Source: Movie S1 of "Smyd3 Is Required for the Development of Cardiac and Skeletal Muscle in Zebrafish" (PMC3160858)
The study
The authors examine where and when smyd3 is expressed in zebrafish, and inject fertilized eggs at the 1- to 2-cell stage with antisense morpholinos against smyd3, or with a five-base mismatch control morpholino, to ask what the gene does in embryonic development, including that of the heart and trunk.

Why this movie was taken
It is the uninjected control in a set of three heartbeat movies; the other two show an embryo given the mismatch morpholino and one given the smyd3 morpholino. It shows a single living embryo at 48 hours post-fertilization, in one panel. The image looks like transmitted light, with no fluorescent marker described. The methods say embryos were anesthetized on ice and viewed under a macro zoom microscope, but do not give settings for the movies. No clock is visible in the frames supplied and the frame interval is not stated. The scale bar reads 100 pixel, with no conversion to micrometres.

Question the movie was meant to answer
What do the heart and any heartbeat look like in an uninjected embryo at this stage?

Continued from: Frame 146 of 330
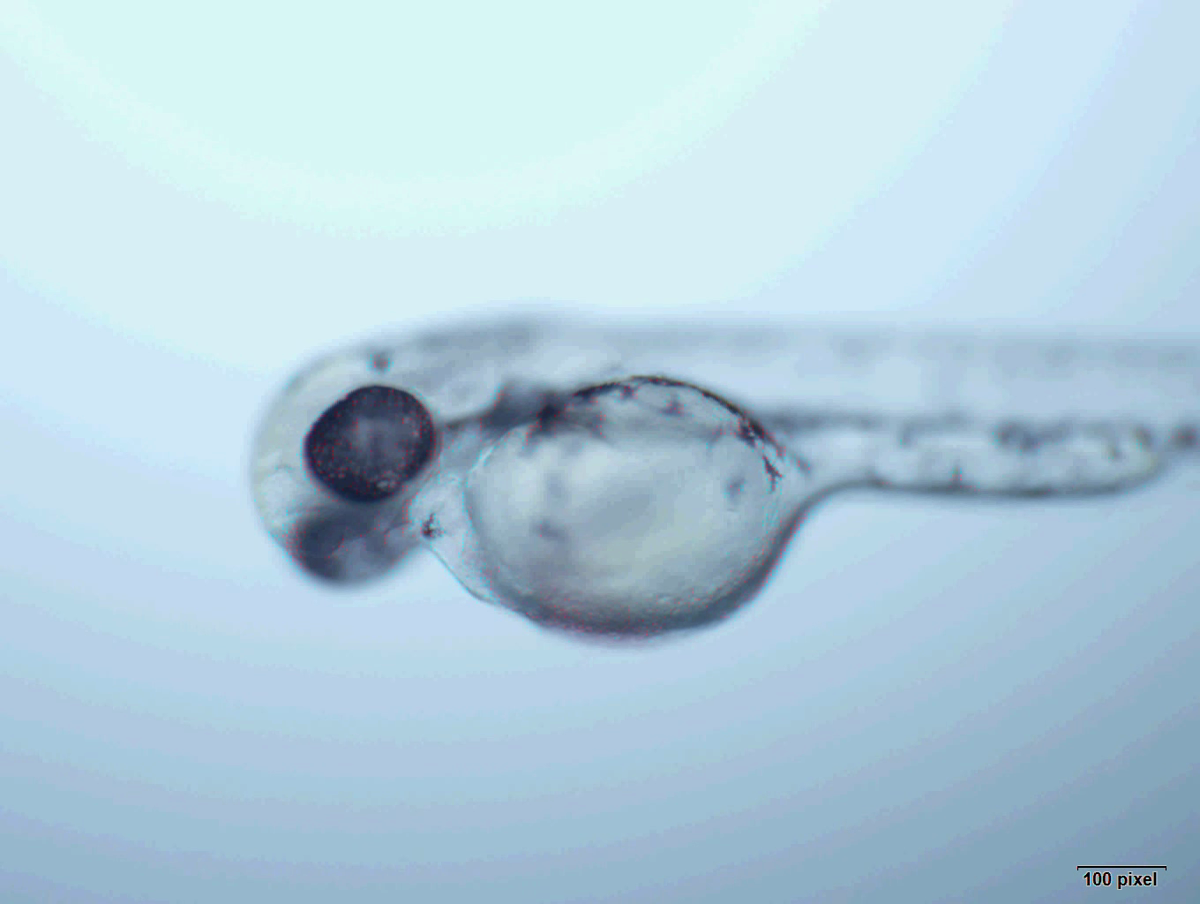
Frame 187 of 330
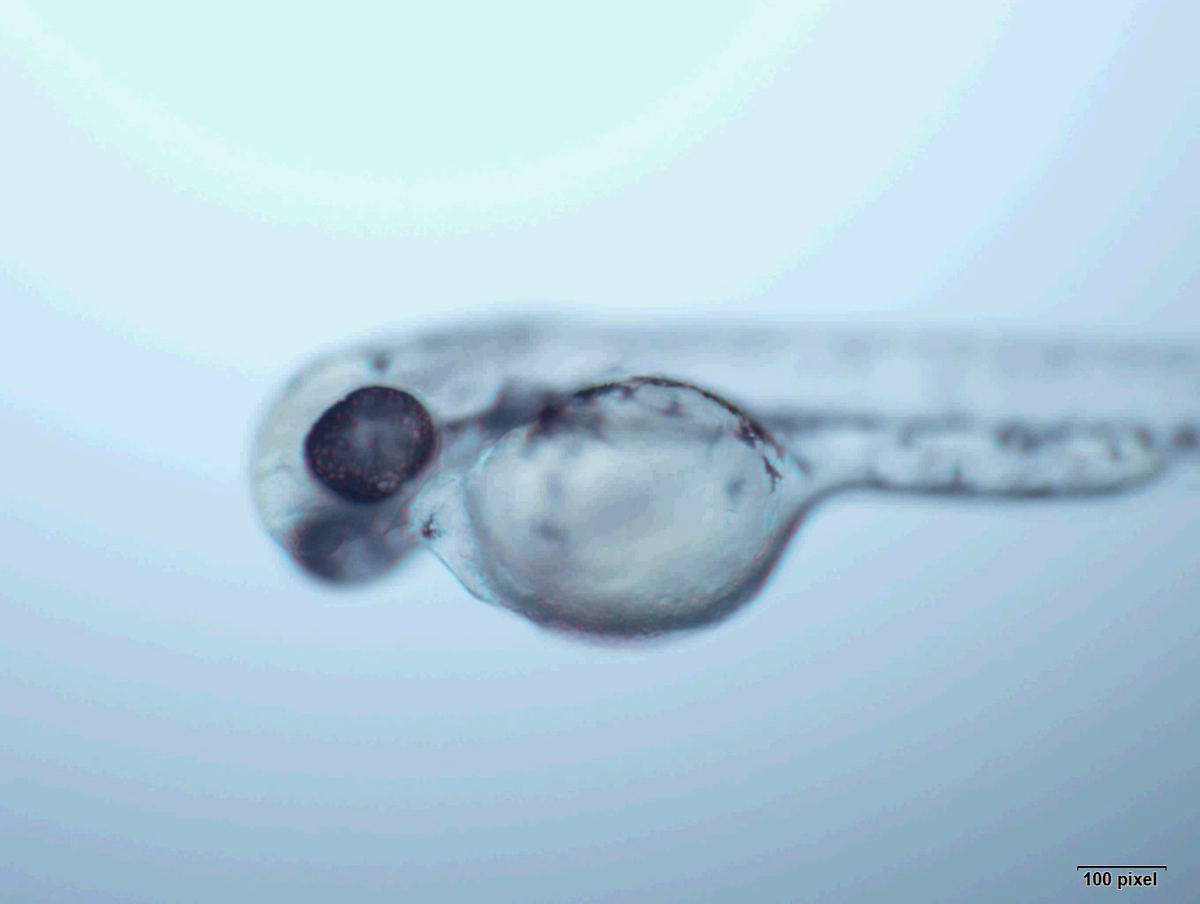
The heart finishes the beat that has just begun and makes two more, with atrial squeezes at about frames 163 and 180. The rhythm therefore stays near 17 frames per beat, and the ventricle pales about frames 152, 170 and 185, well after each squeeze. The speckled stream on the lower front of the yolk again stirs while the atrium refills, so venous return keeps pace with the beat.

The quiet trunk and the active heart are under different control. In other work, the spontaneous coiling of the first day has ended by this age and embryos swim mainly when touched. Trunk muscle needs commands from motor neurons, whereas heart muscle is driven by its own pacemaker cells, so a resting body can carry a beating heart, as it does here.

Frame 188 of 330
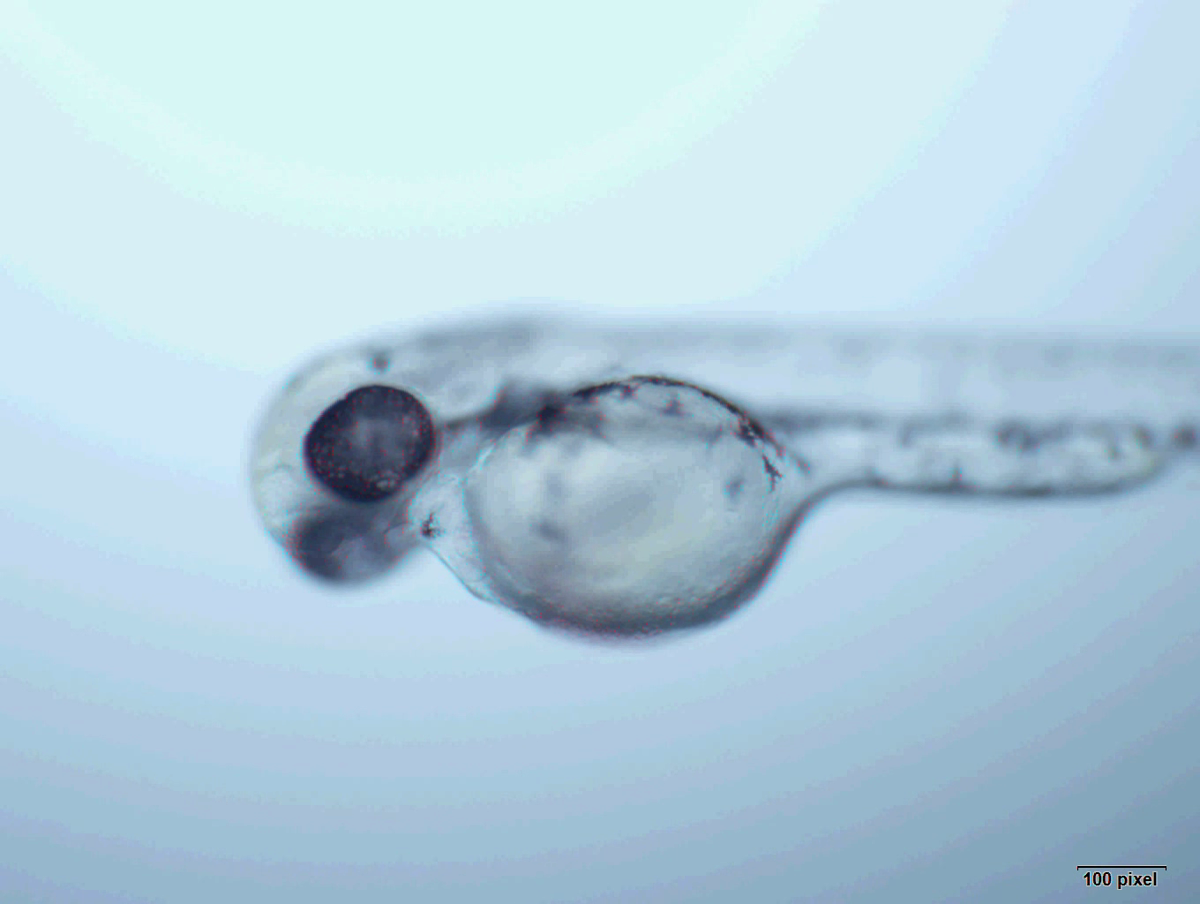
The ventricle is near the end of its emptying in this single frame step, about half a cycle after the last atrial squeeze. Its tissue has already turned pale, and the atrium over the front of the yolk is dark with returned blood. The fine lines beside the jaw melanophore look slightly crisper, but so do the eye and the yolk surface, so that sharpening is picture-wide and not muscle thickening.

One step covers only about a seventeenth of this heart's cycle, so little movement is expected within it. The heart's state is read from the surrounding rhythm.

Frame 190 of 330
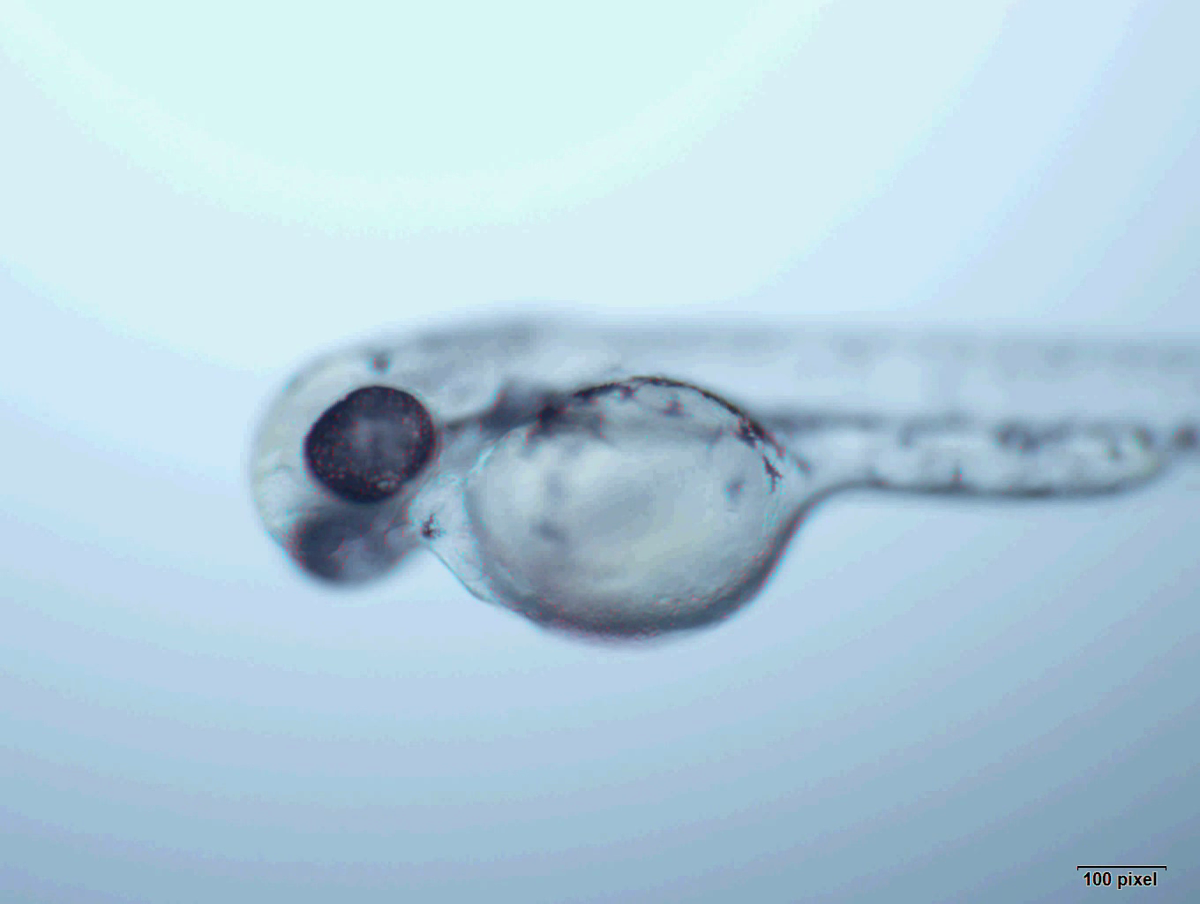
The ventricle settles into its emptied state over these two frame steps. Its wall comes into view as a thin curve set in from the pericardial wall, more distinct at frame 190 than at 188, and the chamber inside it is pale. The atrium over the yolk remains dark, holding the blood for the next beat.

The two chambers can be told apart because they alternate: when one is dark the other is pale. They still overlap to some extent in this view, since the embryo is seen obliquely, so the outline of the atrium is much less clear than that of the ventricle.

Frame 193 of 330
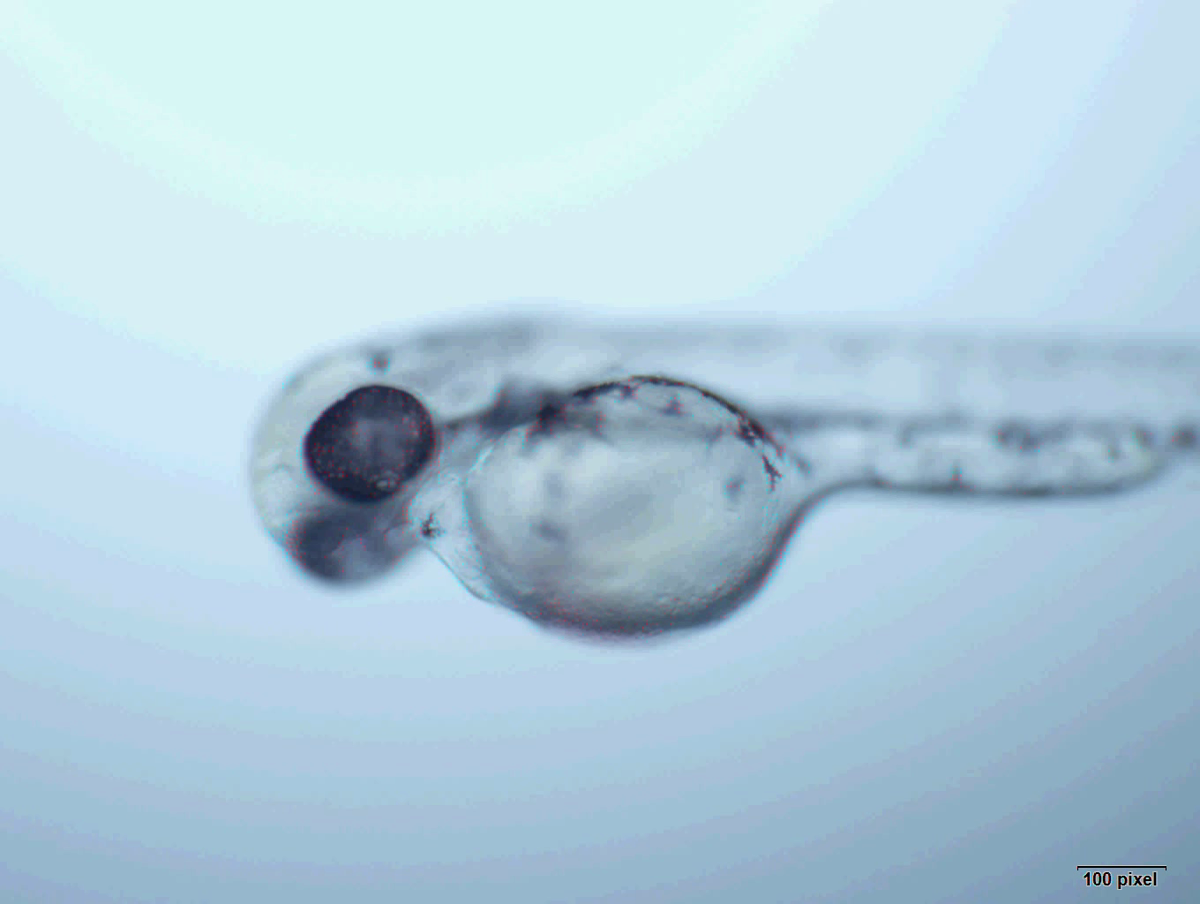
The heart stays in the quiet part of its cycle over these three frame steps. The ventricle is small and pale, its curved wall clearly set in from the pericardial wall, and the atrium over the front of the yolk is still dark and full. The paler tissue near the jaw melanophore fits a chamber that has lost its blood, because red cells carry most of the contrast here.

The pericardial wall lies at its innermost, a very small shift that follows the smaller ventricle beneath it. No atrial squeeze falls in these frames.

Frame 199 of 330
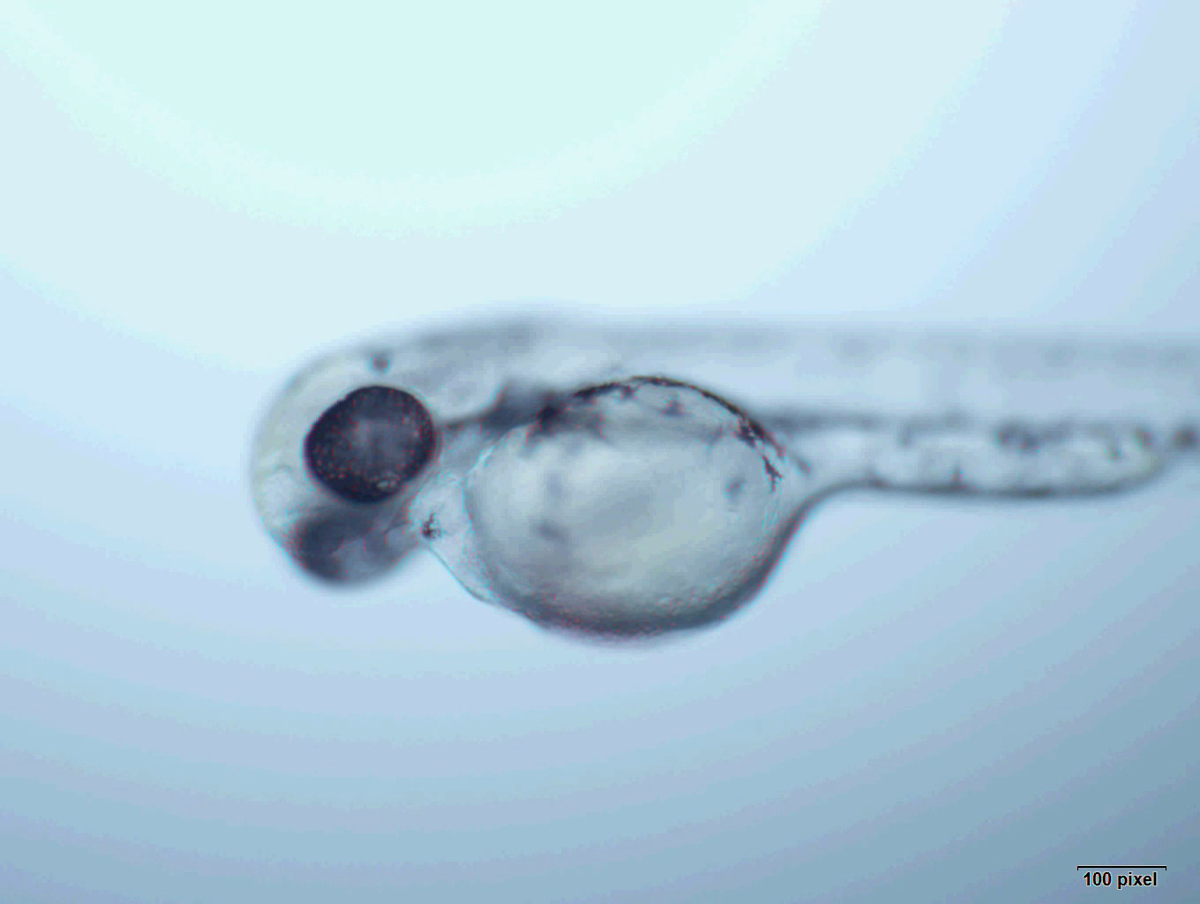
The heart beats within these six frame steps. At frames 194 and 195 the ventricular wall is still a curve in a pale wedge. At 196 the curve is gone and the atrium over the yolk pales, and by 197 to 199 the ventricle is dark with speckles that are probably red cells. The change from an empty to a filled ventricle takes only about two frames.

The pericardial wall moves slightly outward as the ventricle expands, then holds. The presumed ventricle spans roughly two-fifths of the eye's width, about 0.1 millimetre if the eye is about a quarter of a millimetre wide, which fits a ventricle of this age.

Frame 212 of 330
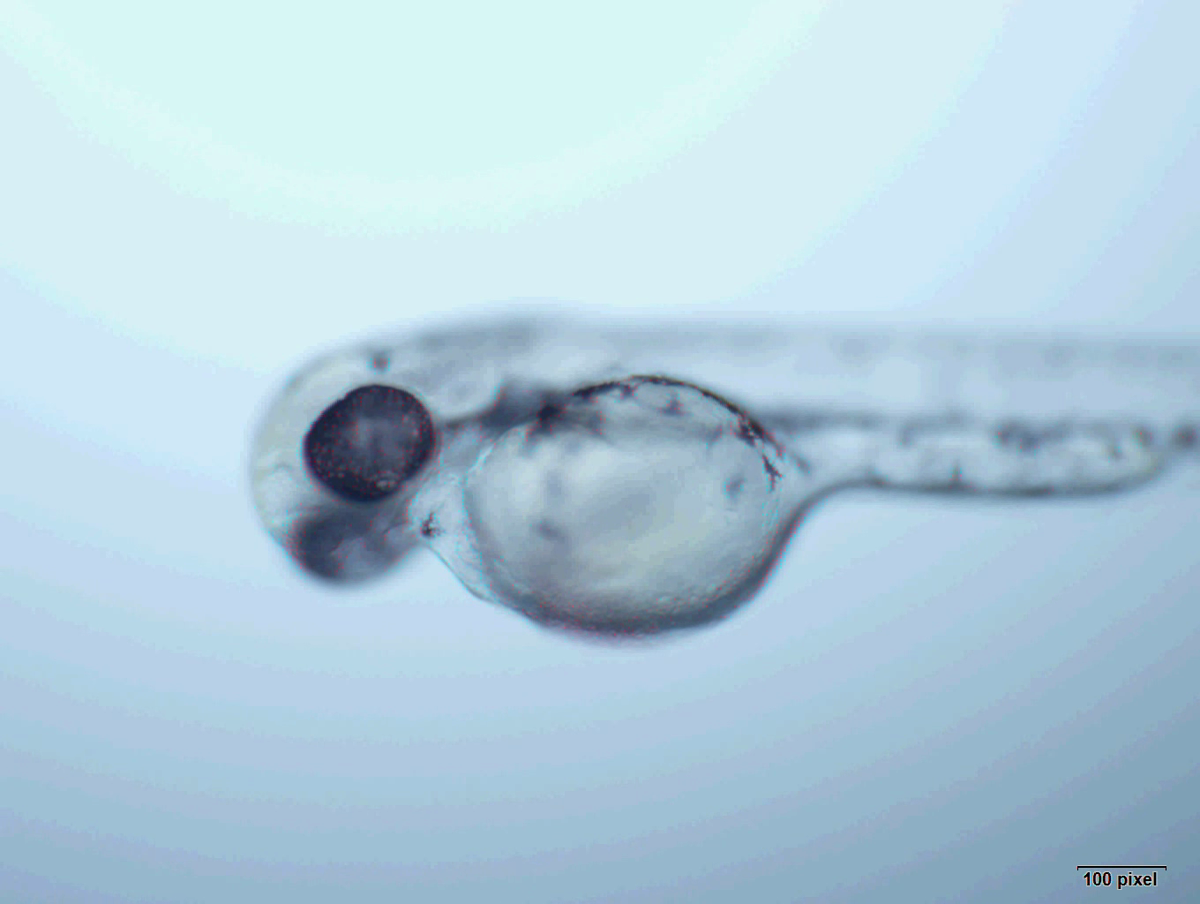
The ventricle empties and the atrium refills, completing the cycle that has just begun, without a new squeeze in these thirteen frames. The atrium darkens again by about frame 202 and the ventricle pales at about 203. From about frame 205 the ventricular wall reappears as a curve inside the pericardial wall, and it stays there until the end of the interval.

The overlap is useful to the pump: as the ventricle pushes blood toward the gill arches, the relaxed atrium takes in the blood that will fill the next beat. The stream on the lower front of the yolk stirs in this same part of the cycle, as it has done before.

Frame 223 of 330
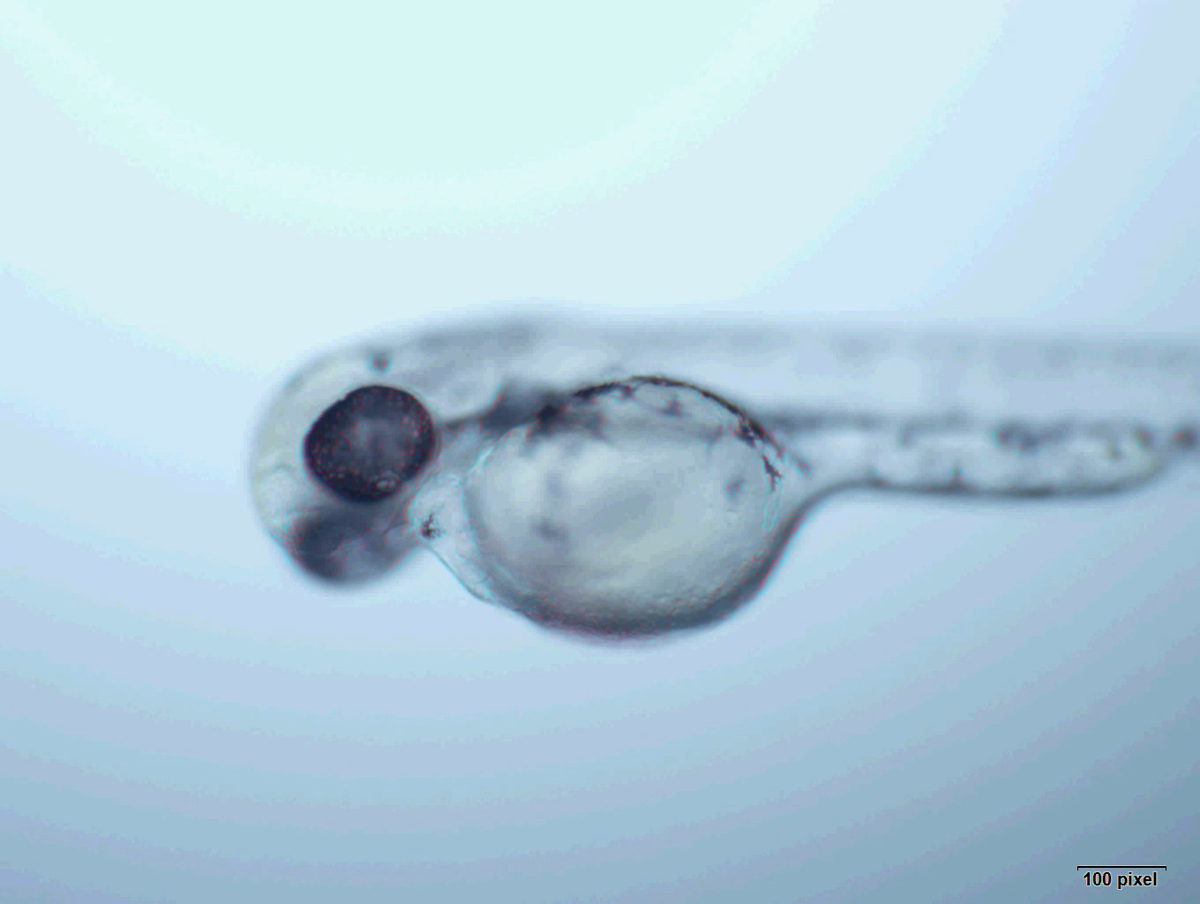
The heart beats again at about frame 214, 18 frames after the previous squeeze. The curved ventricular wall is visible at frames 211 and 213. At 214 it is lost and the wedge turns evenly darker, and by 216 speckles gather in the chamber, with the darkest low down beside the yolk. The atrium has refilled by about frame 218, and the ventricle is pale again by the end of the interval.

The front of the yolk takes part in this: the strip of atrial tissue over it pales and then darkens with each beat. The outline of the yolk itself barely moves, so the change is in the blood held by the atrium rather than in the yolk.

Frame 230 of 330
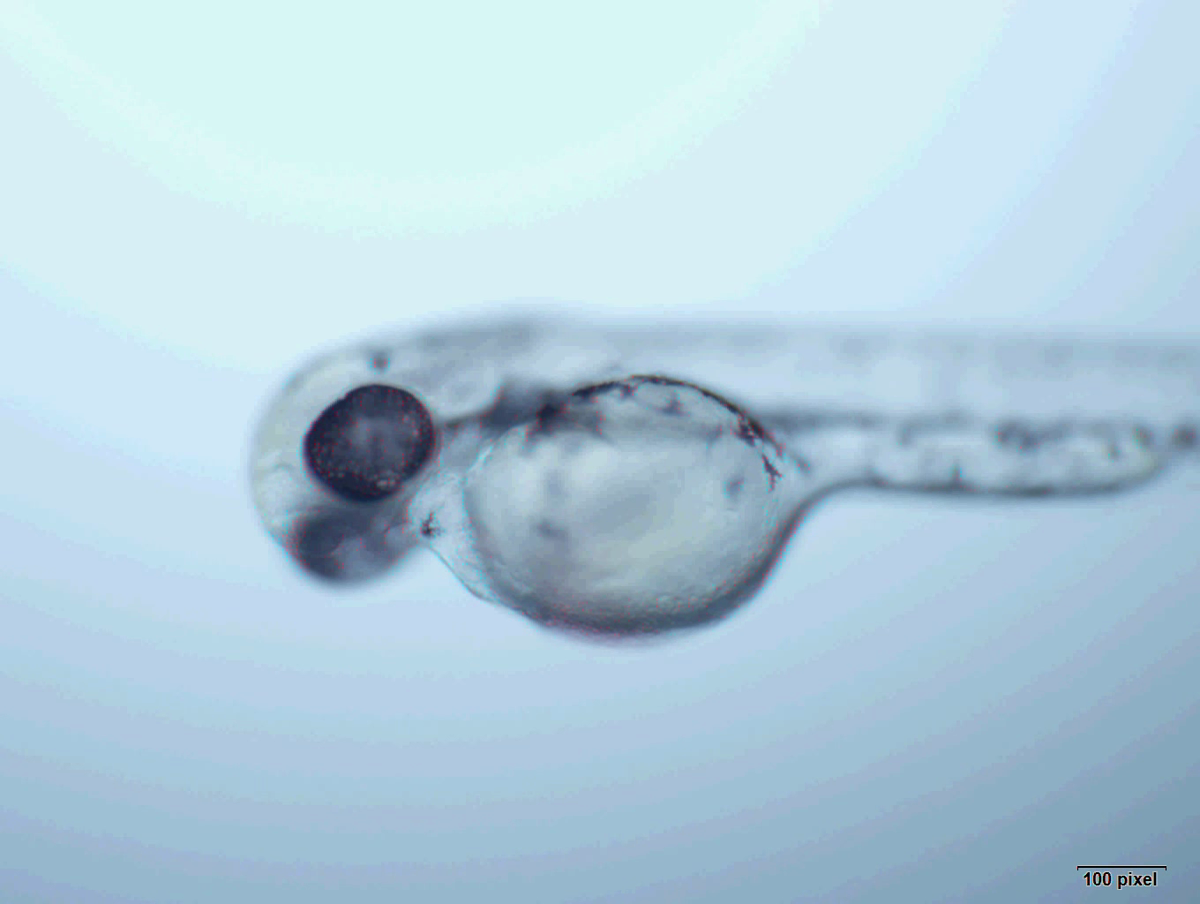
The heart is in the quiet part of its cycle over these seven frames, with the ventricle emptied and the atrium full. The ventricular wall shows as a clear curve inside the pericardial wall from about frame 224 to 230, and the strip over the yolk stays dark. The next squeeze has not yet paled the atrium.

The pericardial wall runs close to the yolk. In other work, a failing heart often lets fluid collect around it, but swelling also depends on how much water enters through the skin and how well the pronephric kidney removes it. In this embryo the beating chambers are the direct evidence of pumping, and the tight pericardium simply agrees with them.

